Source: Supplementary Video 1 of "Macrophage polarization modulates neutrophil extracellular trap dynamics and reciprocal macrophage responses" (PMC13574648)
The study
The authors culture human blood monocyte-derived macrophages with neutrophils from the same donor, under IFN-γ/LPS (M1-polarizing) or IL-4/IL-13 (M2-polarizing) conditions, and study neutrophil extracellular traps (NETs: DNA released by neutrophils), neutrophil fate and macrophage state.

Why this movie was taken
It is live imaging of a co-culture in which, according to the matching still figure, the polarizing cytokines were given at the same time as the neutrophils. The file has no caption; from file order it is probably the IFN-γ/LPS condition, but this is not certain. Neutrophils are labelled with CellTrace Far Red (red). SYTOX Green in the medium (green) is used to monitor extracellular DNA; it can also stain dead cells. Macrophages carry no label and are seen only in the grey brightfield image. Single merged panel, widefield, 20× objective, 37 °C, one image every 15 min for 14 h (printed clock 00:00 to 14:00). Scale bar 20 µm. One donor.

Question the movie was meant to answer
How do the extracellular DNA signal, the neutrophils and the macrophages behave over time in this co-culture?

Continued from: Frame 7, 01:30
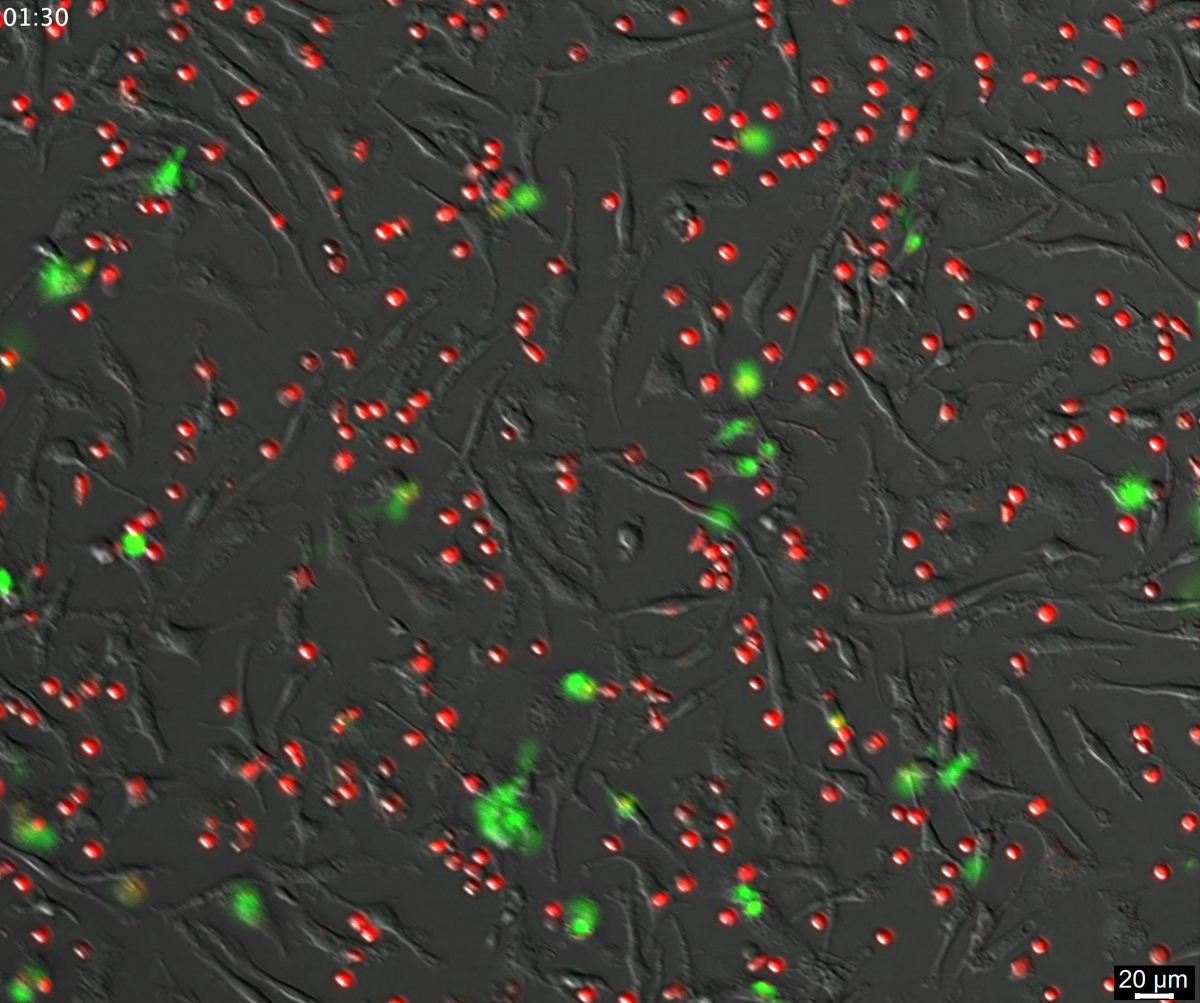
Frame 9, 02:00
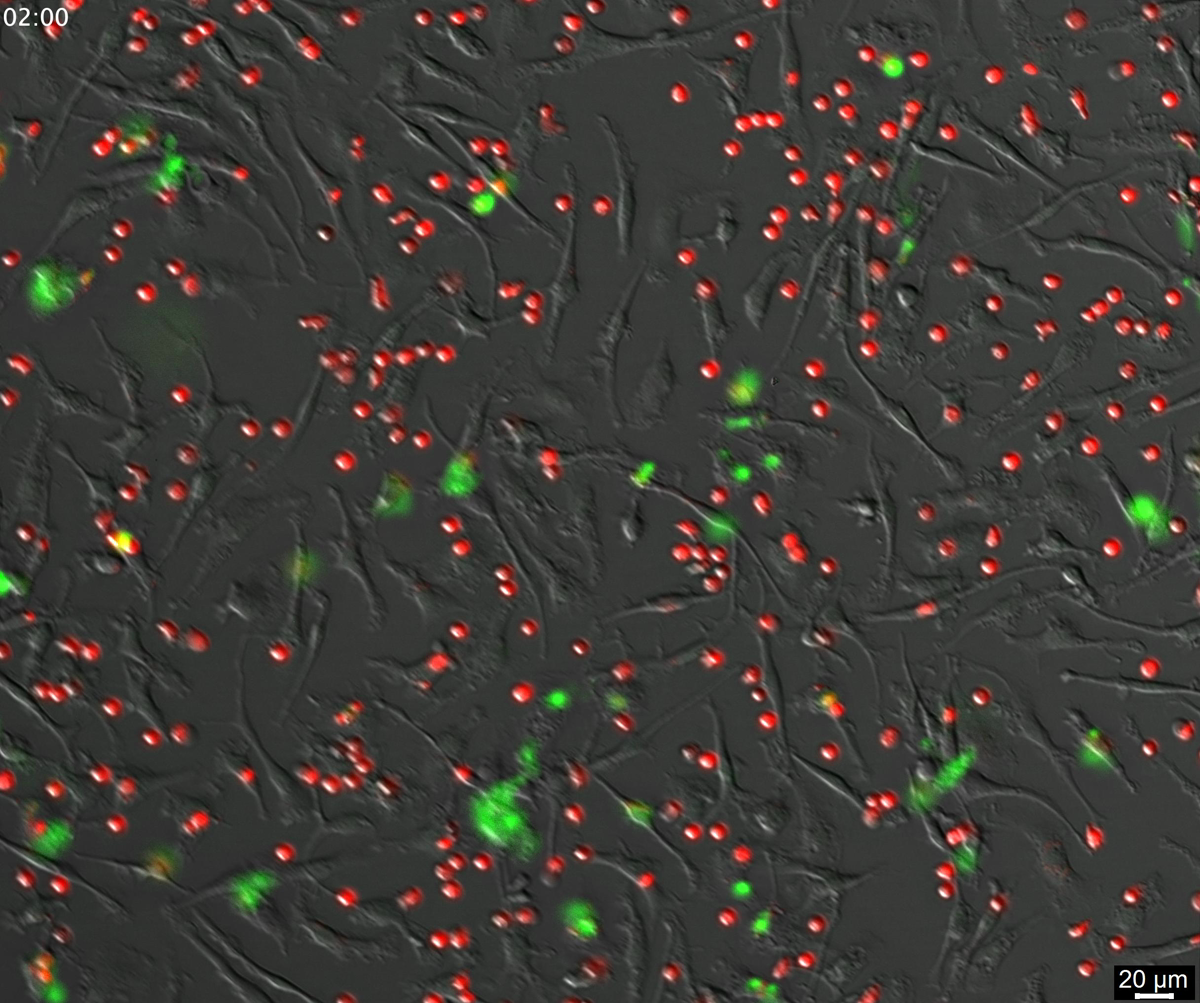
A neutrophil held on a macrophage has probably died in place, the clearest candidate so far. A dim CellTrace-labelled cell stayed on one long macrophage process until 01:45. By 02:00 an irregular SYTOX-positive body, with little CellTrace, lies about one cell width away on the same process. Membrane failure with dye loss would fit, and contact with the macrophage need not be the cause. Replacement by a drifting dead cell remains possible, and the body is too small to call a NET.

Nearby, a faint haze at 01:45 has become a bright, ragged SYTOX patch with CellTrace at its edge. Either a neutrophil is releasing chromatin, or a floating dead cell has settled into focus.

The fragments reported at 01:30 are now smaller and further apart, the elongated one lying as a thin band along a macrophage process. Macrophage handling fits, but uptake is still unproven. The largest patch persists, and most neutrophils still exclude SYTOX, so death remains scattered.

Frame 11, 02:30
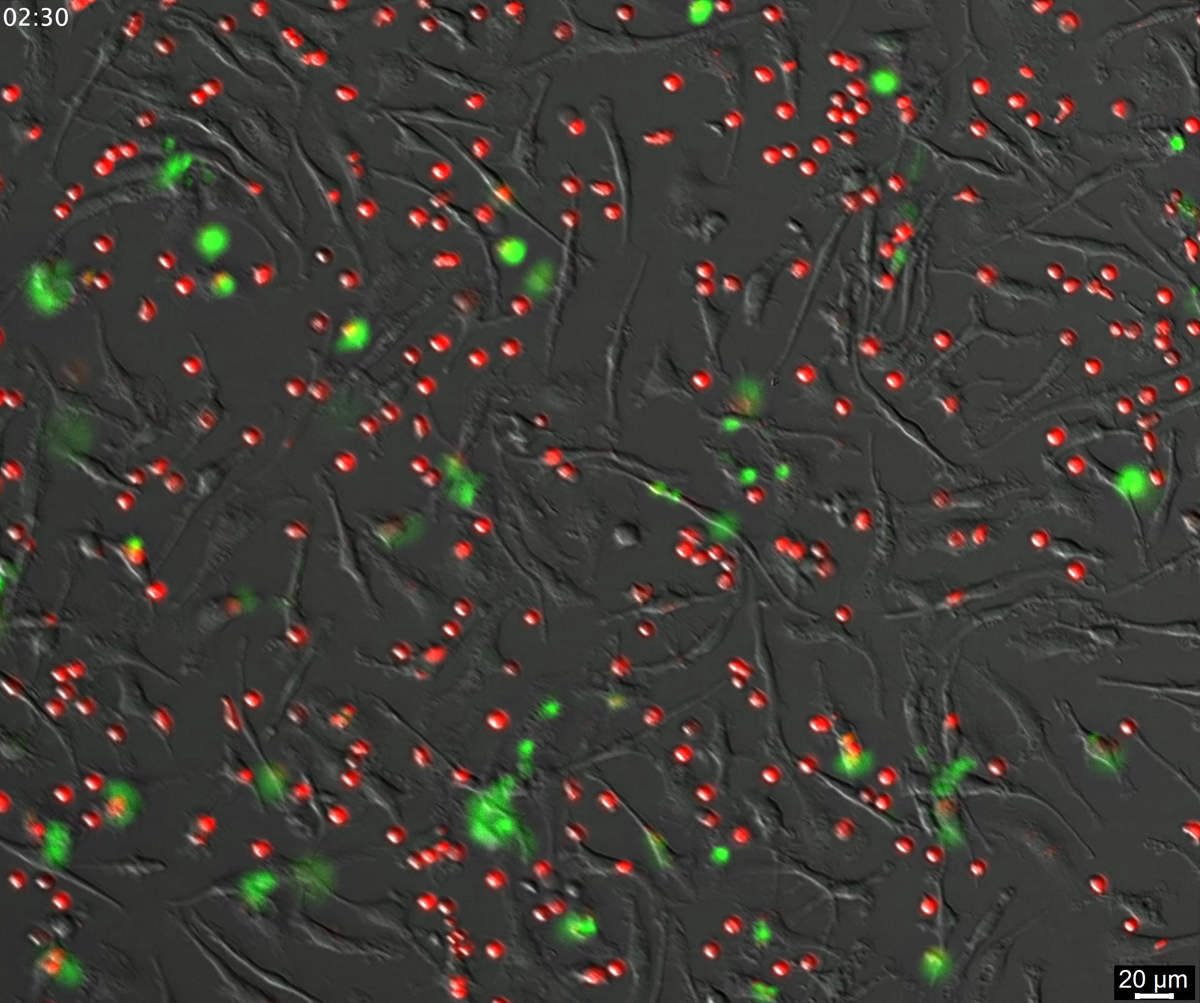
SYTOX-positive material has built up across the field to about 2.5 times its starting area, at roughly four times as many sites, so death and arriving dead cells have outpaced removal so far. This is a gradual accumulation since 00:00 rather than one wave, and most neutrophils still exclude SYTOX.

The sharpest local change is on the macrophage process where a neutrophil probably died before 02:00. Its SYTOX-positive remains divide into small pieces by 02:15, then lie about 10 µm further along the same process. A macrophage hauling or taking up a fragmenting corpse would fit, as would debris sliding along its surface; SYTOX cannot show whether it is inside.

More round SYTOX bodies now carry CellTrace at an edge, but many appear without a traceable precursor, so floating dead neutrophils probably contribute. A diffuse body overlaps a dim neutrophil at 02:15 and is gone from it by 02:30, leaving that neutrophil SYTOX-negative. A better candidate for local leakage is a CellTrace-positive body with slight SYTOX that acquires a broad SYTOX patch beside it, though it also shifts.

The ragged patch that brightened at 02:00 has stayed, so it is probably attached. The large patch persists too, its projection now beaded.

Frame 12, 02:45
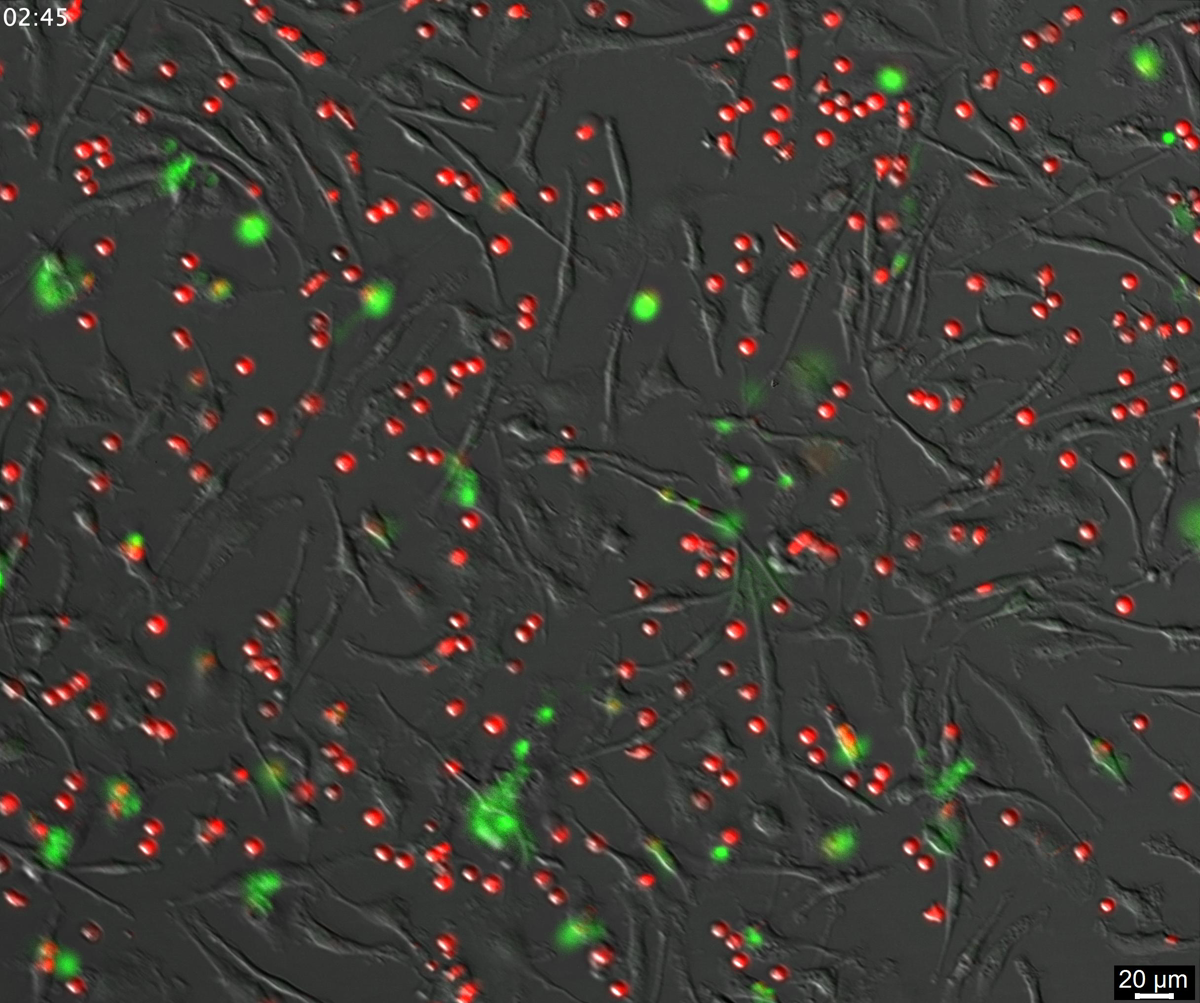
The build-up of SYTOX-positive material stops here: its total area falls for the first time, by about an eighth since 02:30, through corpses drifting off, removal or dilution.

Just beyond the patch that the corpse fragments were approaching, a faint SYTOX veil, about 35 µm across, now overlies several converging macrophage processes, where none was evident at 02:30. Sticky chromatin pulled out over these processes would fit, and the processes give it a fan-like, NET-like look. But it is rounded and diffuse, as loose material floating out of focus above the cells would also be, and the source cell was not seen rupturing. A leaky macrophage is another possibility. The fragments themselves are smaller and a little further along their process, continuing their transport without proving uptake.

Elsewhere, a SYTOX body with CellTrace at its edge has shifted about 20 µm and now trails a faint strand back toward its earlier site, suggesting a dead neutrophil tethered by its own chromatin.

Several compact SYTOX bodies vanish and others appear, again consistent with drifting dead cells, whereas the ragged patches hold their positions. Most neutrophils still exclude SYTOX.

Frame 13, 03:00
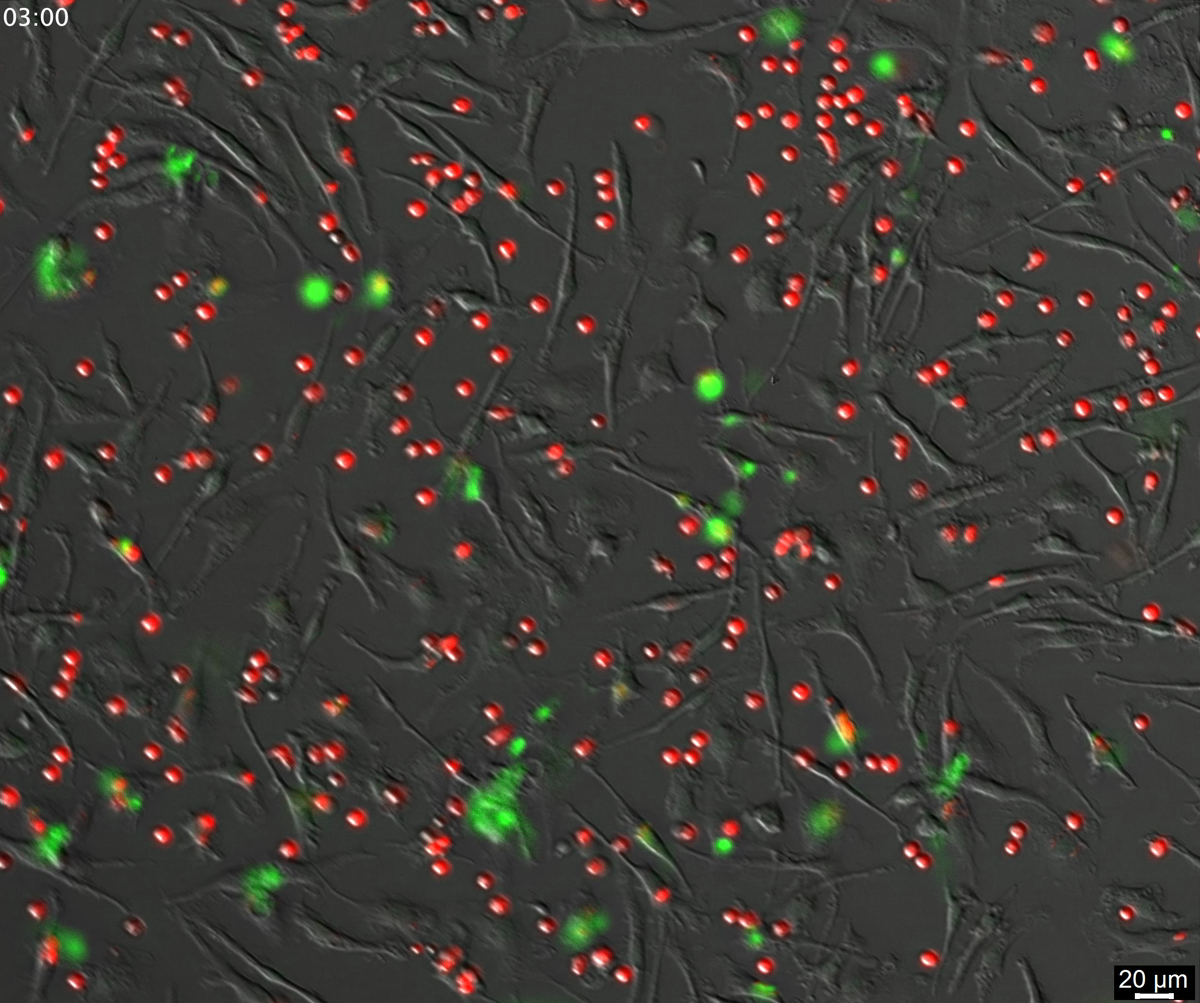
The DNA fan over the macrophage processes did not last, which weakens its reading as an anchored NET. By 03:00 it has largely gone, and a bright, compact SYTOX body with CellTrace signal sits where its processes converged, with a dimmer patch beside it. Loose chromatin may have recoiled or been pulled together, but a floating dead neutrophil landing as the fan detached fits equally. A permeable macrophage is now less likely as the fan's source, since it should have stayed stained. The corpse fragments creep about 5 µm further along their process, the leading one dimming.

Two round SYTOX bodies have probably drifted roughly 50 µm in the same direction, supporting passive transport of loosely attached corpses. The large ragged patches stay anchored.

Near the former fan, several CellTrace-labelled bodies remain packed against a granular cell, changing from a row to a horseshoe. This suggests firm adhesion or possibly early uptake by a macrophage. Most neutrophils still exclude SYTOX.

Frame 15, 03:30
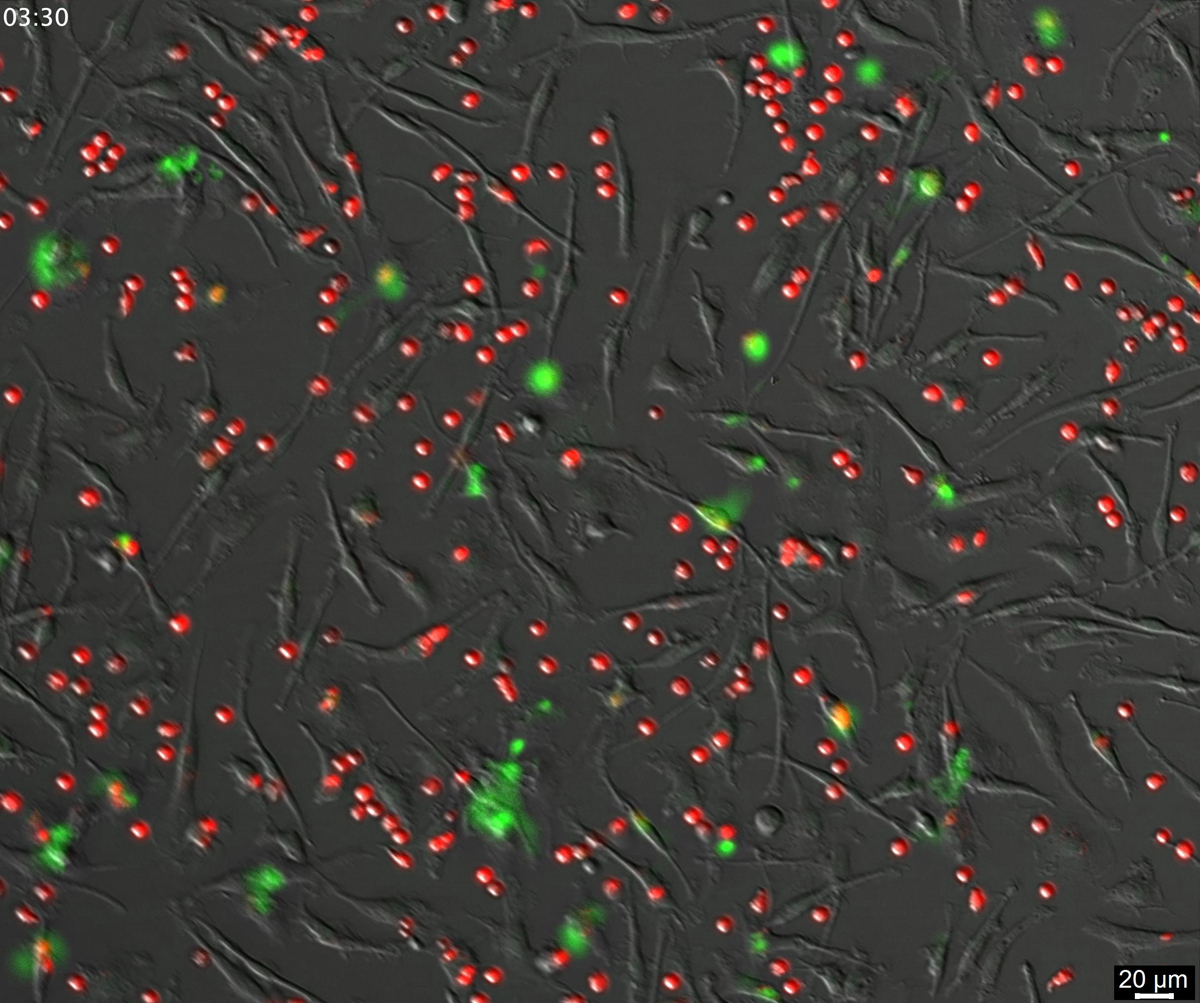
Phagocytosis now has a better candidate, while DNA release stays local. A loose clump of CellTrace-labelled bodies lay at the end of one curved macrophage at 03:00. By 03:15 they line up along its axis, and at 03:30 they form smooth, elongated, SYTOX-negative shapes within its outline as it extends. That fits neutrophils being engulfed by this macrophage, probably intact or early apoptotic ones, but widefield cannot exclude cells flattened on top. The horseshoe noted at 03:00 has also tightened into a clump, consistent with uptake or adhesion.

At the former fan, the compact SYTOX body flattens by 03:15 into a dimmer V with a haze about 30 µm long over the macrophage processes. Chromatin spreading from a dead neutrophil stuck there would fit, and so would the macrophage spreading it; the earlier compaction was therefore not stable.

A new compact SYTOX body sits on another macrophage process, without a clear precursor. The ragged patches persist, and most neutrophils still exclude SYTOX.

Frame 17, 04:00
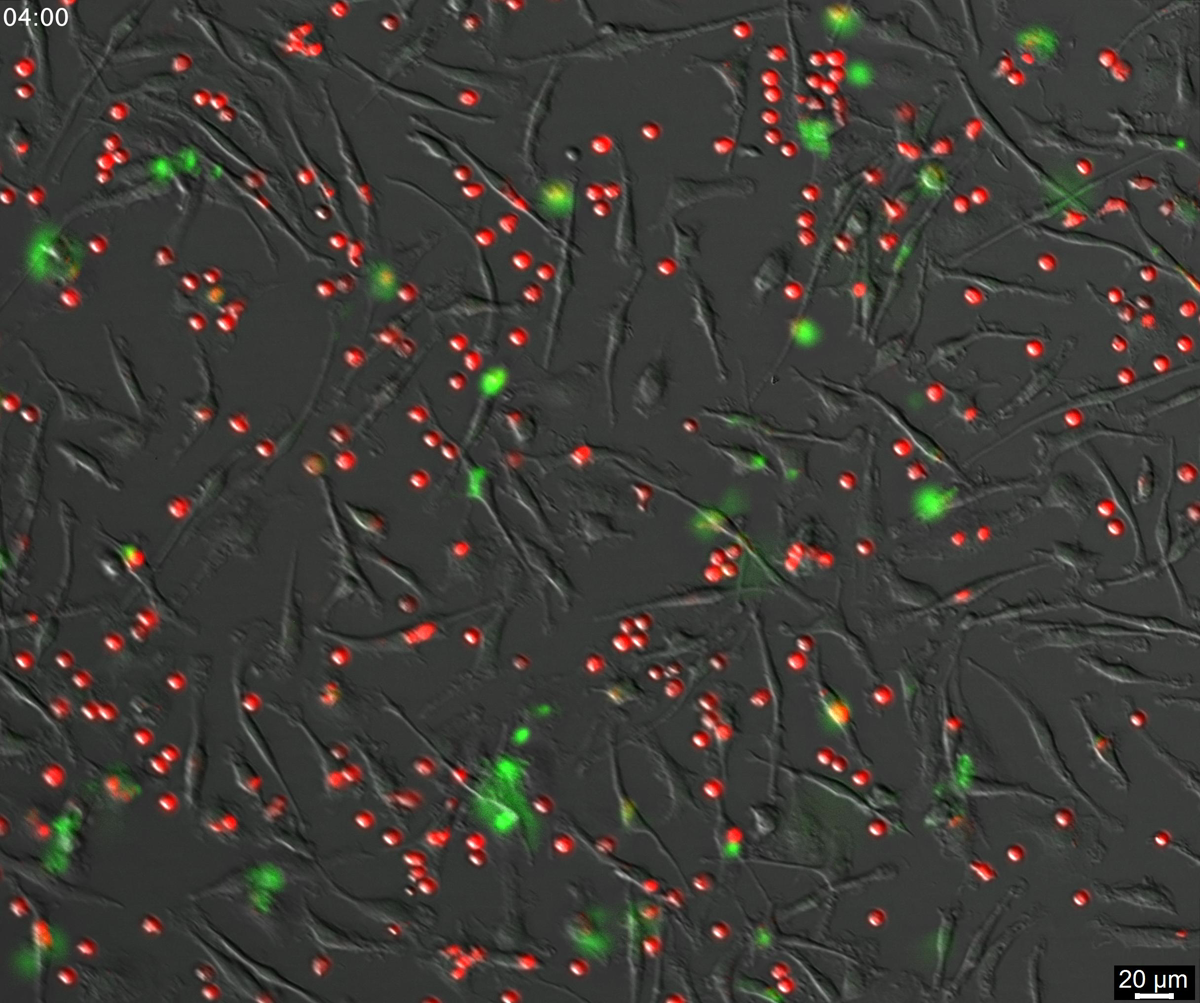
Dead neutrophils attached to macrophages are losing their compact form, while most neutrophils still exclude SYTOX. A newly arrived or newly permeable body with CellTrace at its edge at 03:45 is a ragged, wider SYTOX patch by 04:00, with little CellTrace. Cytoplasmic dye leaking out as chromatin loosens would explain it, by lytic death or NETosis. Near the end of another macrophage process, a compact body positive for both also shows less CellTrace, but it has moved about 15 µm, so turning or a change of focus could lower that signal and this is not good evidence of leakage.

Faint SYTOX strands newly cross overlapping macrophage processes. A faint veil has also returned between the same converging processes that carried one at 02:45, beside the haze. Loose DNA tethered there and swinging in and out of focus would explain a return to one place; a second floating piece is less likely but possible.

The curved macrophage keeps its CellTrace-labelled contents in a smooth, elongated shape while free neutrophils rearrange around it, strengthening the case for engulfment. In contrast, the clump that began as the horseshoe has loosened into distinct bodies, so its tightening at 03:30 was more likely adhesion than uptake.

